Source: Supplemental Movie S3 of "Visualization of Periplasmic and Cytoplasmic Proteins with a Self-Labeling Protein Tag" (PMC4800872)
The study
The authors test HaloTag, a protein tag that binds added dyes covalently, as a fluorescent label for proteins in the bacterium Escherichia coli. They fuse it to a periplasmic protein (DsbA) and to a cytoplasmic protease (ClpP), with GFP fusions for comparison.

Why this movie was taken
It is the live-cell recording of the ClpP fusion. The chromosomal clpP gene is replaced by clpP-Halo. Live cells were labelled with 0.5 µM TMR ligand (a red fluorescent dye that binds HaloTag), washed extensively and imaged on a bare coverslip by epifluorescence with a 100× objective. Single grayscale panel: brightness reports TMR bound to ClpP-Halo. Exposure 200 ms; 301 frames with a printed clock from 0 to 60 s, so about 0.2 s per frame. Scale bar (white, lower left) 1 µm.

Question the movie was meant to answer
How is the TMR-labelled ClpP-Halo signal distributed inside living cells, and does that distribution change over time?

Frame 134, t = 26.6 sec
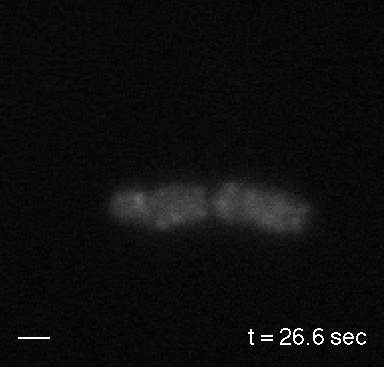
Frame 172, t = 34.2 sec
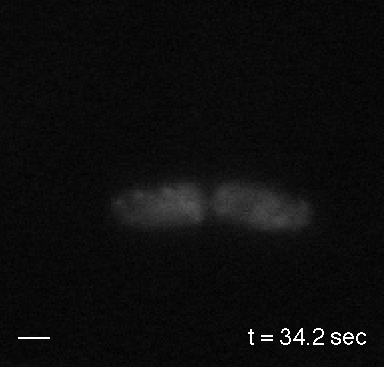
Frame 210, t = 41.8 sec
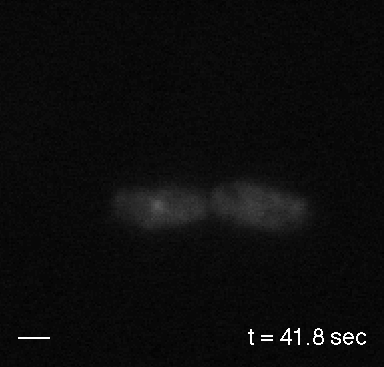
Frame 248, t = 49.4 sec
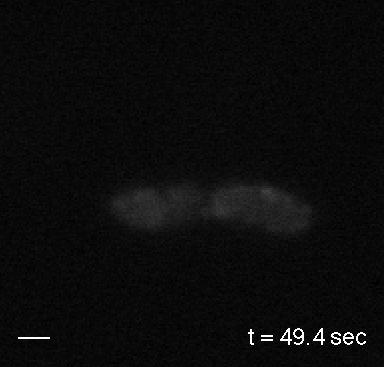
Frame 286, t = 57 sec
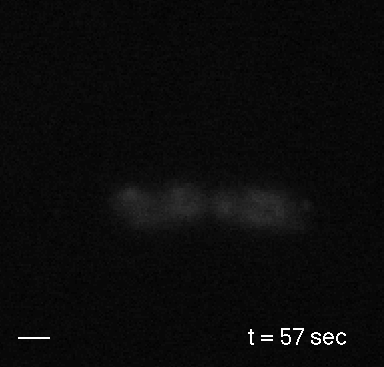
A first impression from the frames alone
The recurrent flank site and the lasting spot just inward of the pole may be one long-lived slow ClpP-Halo object. Seen in frames: in the supplied views a compact enrichment lies at almost the same place at 22.2, 25.6, 26.6, 27.4, 29, 30.8, 32.4, 39.4, 44.4, 46.2, 53 and 57 s, while the rest of the cytoplasm rearranges and sometimes empties around it, as at 25.6 s. The notes treat the spot at 24.2-27.6 s and the flank site from 28.6 s as two things, but their positions differ by only a few tenths of a micrometre. Known: a freely diffusing barrel would leave such a spot in much less than a second. Inference: one slow complex moving in and out of focus, or a fixed docking place (a bound partner or substrate, a nucleoid-edge pocket, an aggregate, a membrane site) that exchanges barrels. Gaps in the sequence, such as at 36 s, keep both readings open.

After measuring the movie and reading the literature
A protease spot lingers in one bacterium
In one of two live E. coli cells in a single movie, a faint spot of dye-labelled ClpP protease keeps reappearing within a few tenths of a micrometre of one place near the cell edge for most of a minute, while most of the protein moves about; the cause was not tested, but the tag itself is a known source of such spots.

What would settle the cause cannot be run here: FRAP, a live free-HaloTag control, a live ClpP-msfGFP movie and an aggregate or nucleoid marker are all missing. The claim below is therefore about a place, in 1 of 2 cells in one movie.

ClpP is a barrel-shaped protease that should wander through the cytoplasm. Most of it does: interior speckle loses its pattern within about a second, roughly as for particles moving at 0.1 µm²/s. The upper flank of the left cell differs. A spot there shows in the time average and in all five 12 s windows, from frame 1 rather than 112. Among 104 positions round both cells it ranks first. A uniform cell of the same outline gives about half its contrast or less, and the opposite flank shows no excess. In 160 simulations with comparable speckle, chance gave at most about half the real persistent excess, and usually far less.

Several measurements temper this. By two other measures, tracker occupancy and longest run, the right cell's pole site lasts longer than the flank, although corner shape supplies much of its signal. Simulations with 20-40 particles, close to the authors' 20-50 oligomers, can match the excess, though only with speckle 4-7 times too strong. The spot sinks nearly to control level in frames 41-50, 171-210 and at the end.

The first reader rightly suspected that the spot near the pole and the flank site are one feature: frame by frame it lies 0.16 µm further in at 24-28 s, then returns. It wanders about 0.25 µm with slow, confined motion, part of which may be cell movement.

One object or an exchanging site? Undecided. Dimming in step with the cell fits one object. The fade and return at 34-42 s and the brightening near frame 104 fit exchange, but passing clouds or focus could produce both. Its light, roughly 0.5-1% of the cell's, suggests about one barrel or less, on uncalibrated frames; that also weighs somewhat against a multi-barrel cluster.

The paper offers an ordinary explanation: live ClpP is highly mobile, but ClpP-Halo keeps weak artificial foci because HaloTag is not fully monomeric, with a fixed-cell example absent with msfGFP. It does not, in the passages read, describe this live site. Slow confined aggregates and ClpP on aggregates are known. The other movies cannot test it. What is left as new is modest: the duration and small wandering of one such site in one live cell.

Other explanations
1. Chance recurrence of mobile particles: for, sparse simulations (20-40 particles) reach 0.077-0.082 at D=0.1 and more when slower; against, amplitude-comparable ones reach 0.014-0.041 against 0.080. About 5%.
2. Outline effect: for, it explains much of the pole sites; against, it gives about 0.08 of 0.15-0.22 at the flank, with no excess opposite. The model uses an assumed blur. About 3%.
3. Dirt, stuck dye or camera pattern: for, a fixed place; against, it moves 0.16 µm in and back, fades and returns. Dye on the envelope is not excluded. About 4%.
4. Docking site exchanging barrels: for, fades and recoveries; against, focus and passing clouds would do the same. Untested.
5. Natural aggregate with ClpXP bound: for, ClpX and ClpP are reported on aggregates in E. coli; against, dim and no marker. Untested.
6. Cell rolling or drift: for, x motion correlates 0.42 with the left pole site and the pole edge shifts late; against, y motion does not correlate (-0.06 to 0.10) and the top edge varies by only about 2 px. It may add to the wandering but does not make the spot.

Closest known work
Nearest opened: PMC4800872 (source; passages, Fig. 4, Fig. S2). Same strain and residual ClpP-Halo foci; it shows the focus fixed. Left as new: how long one such site lasts and how little it moves in a live cell, in one cell.
PMC3636022 (opened, passages): IbpA-YFP aggregates in E. coli, about 500 nm²/s, confined to nucleoid-free pole space; same kind of slow confined spot, different protein and sampling (the flank spot's apparent D is about four times higher).
PMC5415555 (opened, passages): cites ClpX and ClpP on aggregates in E. coli and B. subtilis; no live tracking there.
PMC6536506 (opened, passages): HaloTag counting of scarce proteins in E. coli; no such site in what was read.
PMC5966378 (search abstract only): dynamic polar complexes held by nucleoid occlusion.
Not opened: source reference 43 on ClpP tag artefacts (not found by search), Winkler 2010 and Kain 2008 (not in the open collection).

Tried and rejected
Free Gaussian fitting alone: not specific, 47-64% acceptance at control sites. A first simulation compared raw contrast without removing the edge effect: null values 0.097-0.545 overlapped the real 0.153, so it could not discriminate. A second timed out. The shape-subtracted one discriminates once speckle amplitude is matched, but not with 20-40 particles. Bleaching steps were not attempted: noise and passing clouds are too large. The simulation was run for the left cell only, so the right cell's lasting sites have only the shape comparison. No duplicated frames.

